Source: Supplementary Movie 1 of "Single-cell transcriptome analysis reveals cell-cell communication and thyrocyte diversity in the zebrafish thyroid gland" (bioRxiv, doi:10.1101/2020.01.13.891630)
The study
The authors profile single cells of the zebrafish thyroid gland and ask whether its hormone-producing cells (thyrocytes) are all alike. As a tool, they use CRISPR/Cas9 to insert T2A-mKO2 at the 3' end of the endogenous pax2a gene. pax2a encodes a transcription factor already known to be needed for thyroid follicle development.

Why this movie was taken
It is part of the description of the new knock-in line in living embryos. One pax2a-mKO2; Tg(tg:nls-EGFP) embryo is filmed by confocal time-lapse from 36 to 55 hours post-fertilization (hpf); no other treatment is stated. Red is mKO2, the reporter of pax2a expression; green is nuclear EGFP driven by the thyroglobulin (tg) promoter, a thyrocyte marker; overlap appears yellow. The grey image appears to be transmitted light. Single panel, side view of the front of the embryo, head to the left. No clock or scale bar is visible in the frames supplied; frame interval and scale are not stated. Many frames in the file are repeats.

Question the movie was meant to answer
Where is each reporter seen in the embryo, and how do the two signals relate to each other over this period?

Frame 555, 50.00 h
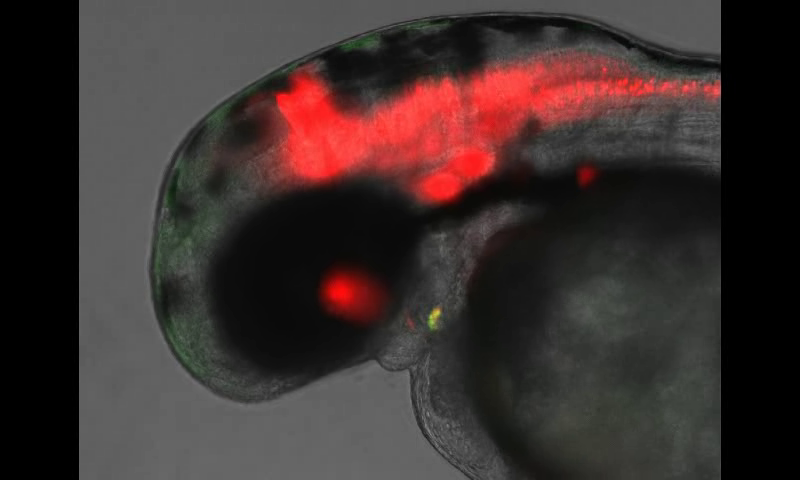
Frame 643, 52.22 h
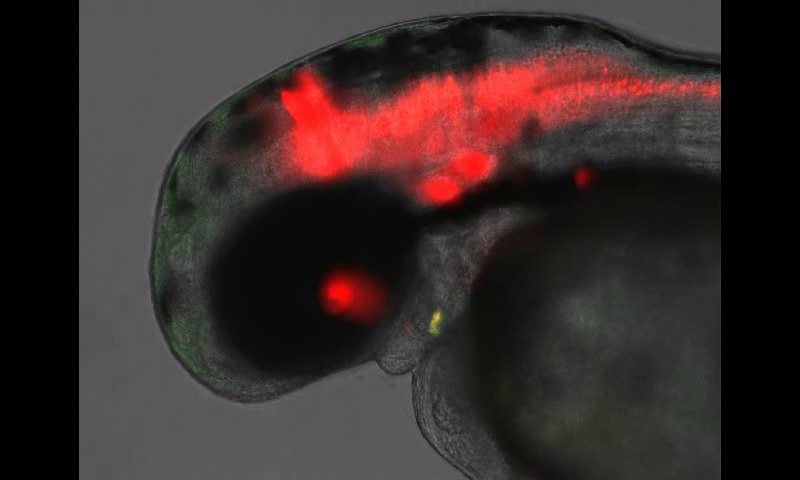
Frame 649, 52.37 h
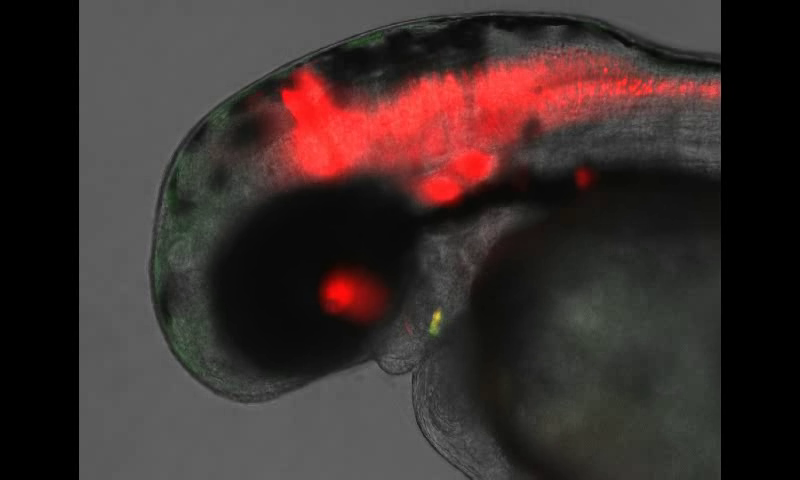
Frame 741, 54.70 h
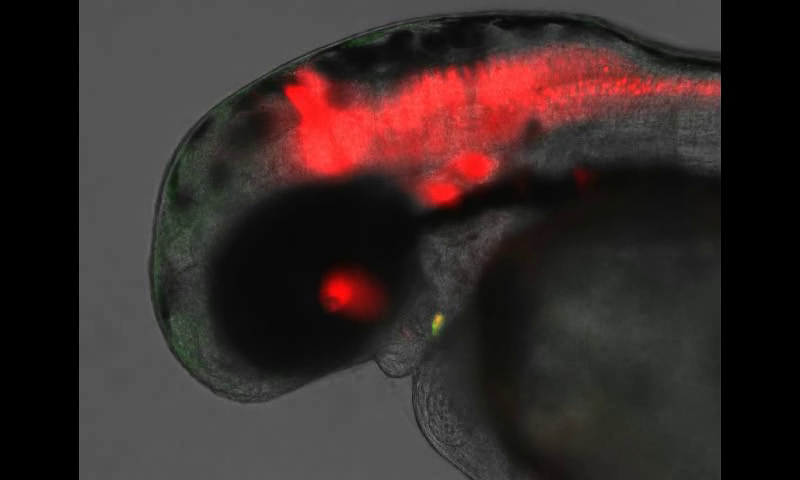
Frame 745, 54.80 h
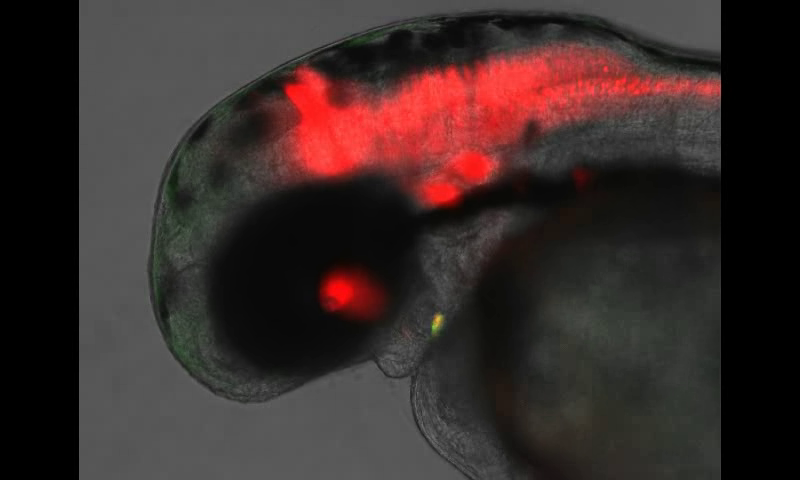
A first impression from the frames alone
Thyroid group keeps mKO2-rich dorsal and EGFP-rich ventral ends through changes of shape. Frames: from about 48 to 55 h the core passes from crescent to strand to oval, while mKO2 stays relatively stronger dorsally and EGFP ventrally. Known design: EGFP is nuclear and T2A-released mKO2 is cell-wide. Inference: a gradient kept for seven hours through reshaping suggests that the few thyrocytes already differ in pax2a-to-tg reporter balance, which bears directly on whether thyrocytes are all alike. It might reflect order of differentiation (ventral cells older) or a signal from one side, such as the outflow tract. A different arrangement of nuclei and cytoplasm, or channel-dependent scattering, could mimic it.

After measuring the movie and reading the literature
Young fish thyroid is redder at one end
In all 47 distinct images from 48 to 55 hours of one zebrafish embryo, the tiny thyroid has more pax2a reporter relative to thyroid-marker signal in its upper end than in its lower end, but at this resolution it cannot be said whether individual cells differ.

What cannot be tested comes first: this is one embryo, with no second movie, no z-stack and no resolved cells. Whether single thyrocytes differ, and why, is untested.

The zebrafish thyroid at two days is a clump of tens of cells beside the heart's outflow. Here mKO2 reports pax2a and nuclear EGFP reports thyroglobulin. The first reader saw a dorsal red end and a ventral green end from 48 to 55 h and proposed that the cells already differ.

The colour difference is there. The red/green ratio is higher dorsally in 47 of 47 distinct images, about 1.5-fold between halves; in the brightest core only, in 32 of 36. Copying the EGFP shape into red gives no gradient, a half-pixel colour offset gives about a quarter of the effect, and a planted gradient is recovered. After 48 h a gradient beats a free channel shift in 47 of 47 images; before 48 h in only 13 of 39, so an offset is not excluded there.

Two parts need correction. First, the ventral end is better called mKO2-poor than EGFP-rich: mKO2 halves there, while EGFP is slightly higher dorsally in 40 of 47 images. The exceptions matter: EGFP is higher ventrally around 48-49 h, and in the brightest core there is no preference (20 of 36). Second, the arrangement is not constant: it is absent at 36-38 h, changes direction before 48 h, and steps up at 48 h as the crescent loses its lower limb.

The cause is open. The ventral ratio falls earlier and further as EGFP rises, which would suit earlier differentiation; that is inference and leans partly on frames where an offset fits as well. Packing of nuclei and cytoplasm could give the same colours. Scattering fits less well, since mKO2 is higher dorsally throughout, but depth is unknown. Both proteins are long-lived, so their ratio is history.

In the paper's stills at 55 hpf, judged by eye, one of three embryos has a similar direction, one is nearly uniform and one is if anything reversed. The last shows neighbouring cells of unequal colour, which supports cell differences but not a fixed axis.

The paper's own claim is that adult thyrocytes are pax2a-low or pax2a-high with similar tg, the low cells scattered. It mentions nothing of this in embryos, nor do the passages I read elsewhere. What is new is only a one-sided ratio at 48-55 h in one embryo: a lead for per-cell 3D measurement, not evidence for patterning along an axis.

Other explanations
1. Cell packing: nuclear EGFP versus cell-wide mKO2, so a nucleus-dense ventral part looks greener. For: known design; cells are not resolved in a core about 20 pixels tall; ventral EGFP exceeds dorsal at about 48-49 h. Against: mKO2 must halve ventrally while EGFP stays near level. Untested. About 25%.
2. Optical: scattering or focus differing between channels. For: no z information; frame-to-frame brightness jumps occur. Against: scattering removes green more than red, so a deep dorsal end should lose mKO2 too, yet mKO2 is higher dorsally in 47/47 and EGFP in 40/47. The EGFP part fails in 7 images, so this argues against but does not exclude it. About 15%.
3. Channel offset: 0.55 pixel explains at most 0.27 of 0.52-0.97; loses to a gradient in 47/47 after 48 h, but not before (13/39). Sufficient alone after 48 h: about 3%.
4. Loss of the crescent's lower limb from view, or its folding to the midline, at about 48 h: can explain the step, not the 7 h that follow.
5. Compression or display: rejected as sole cause; a non-linear display (gamma) would alter its size.
6. Reporter lag: both proteins are long-lived (established knowledge), so the ratio is history, not present transcription. Compatible with the best explanation.

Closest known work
Nearest: source preprint 10.1101/2020.01.13.891630 (opened, passages): same reporters, adult mKO2-Low and -High thyrocytes with similar tg, scattered. Left as new: only the one-sided ratio at 48-55 hpf, in one embryo.
PMC10214844 (opened, passages): nearest in stage; Pax2a+ foregut progenitors at 18-55 hpf, only a subpopulation becoming thyroid precursors, 30-40 differentiated cells at 55 hpf; no dorsoventral pax2a/tg gradient in the passages seen.
PMC5884836 (opened, passages): makes the tg:nlsEGFP line, onset about 36 hpf; no pax2a reporter ratio in the passages.
PMC8719337 (opened, passages): asynchronous, position-related thyroid differentiation in mouse; other species and markers.
PMC10700497 (opened, passages): NF-kB-active thyrocyte subset in protruding zebrafish cells from 2.5 dpf; other reporter, later.
PMC8213386, PMC8091578, PMC11009301: search results only, not opened.

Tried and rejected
Rejected as full explanations after 48 h: fixed or free channel offset, compression, background handling. Before 48 h a channel offset could NOT be rejected (13/39). A global red-gain change as cause of the 48 h step: across frames 459-495 lens red varied 27.3-31.1 (up to 13%, highest at frame 471) and brain red 29.2-31.4, but thyroid red and green moved together, so the ratio step is local; my earlier 'few per cent' was too low. Also corrected: 'EGFP never higher ventrally' (it is in 7/47, and more at higher thresholds) and 'residual halved in nearly all images' (29/47). Stills: by eye, no consistent direction. Per-cell measurement: impossible at this pixel size with half-resolution colour.

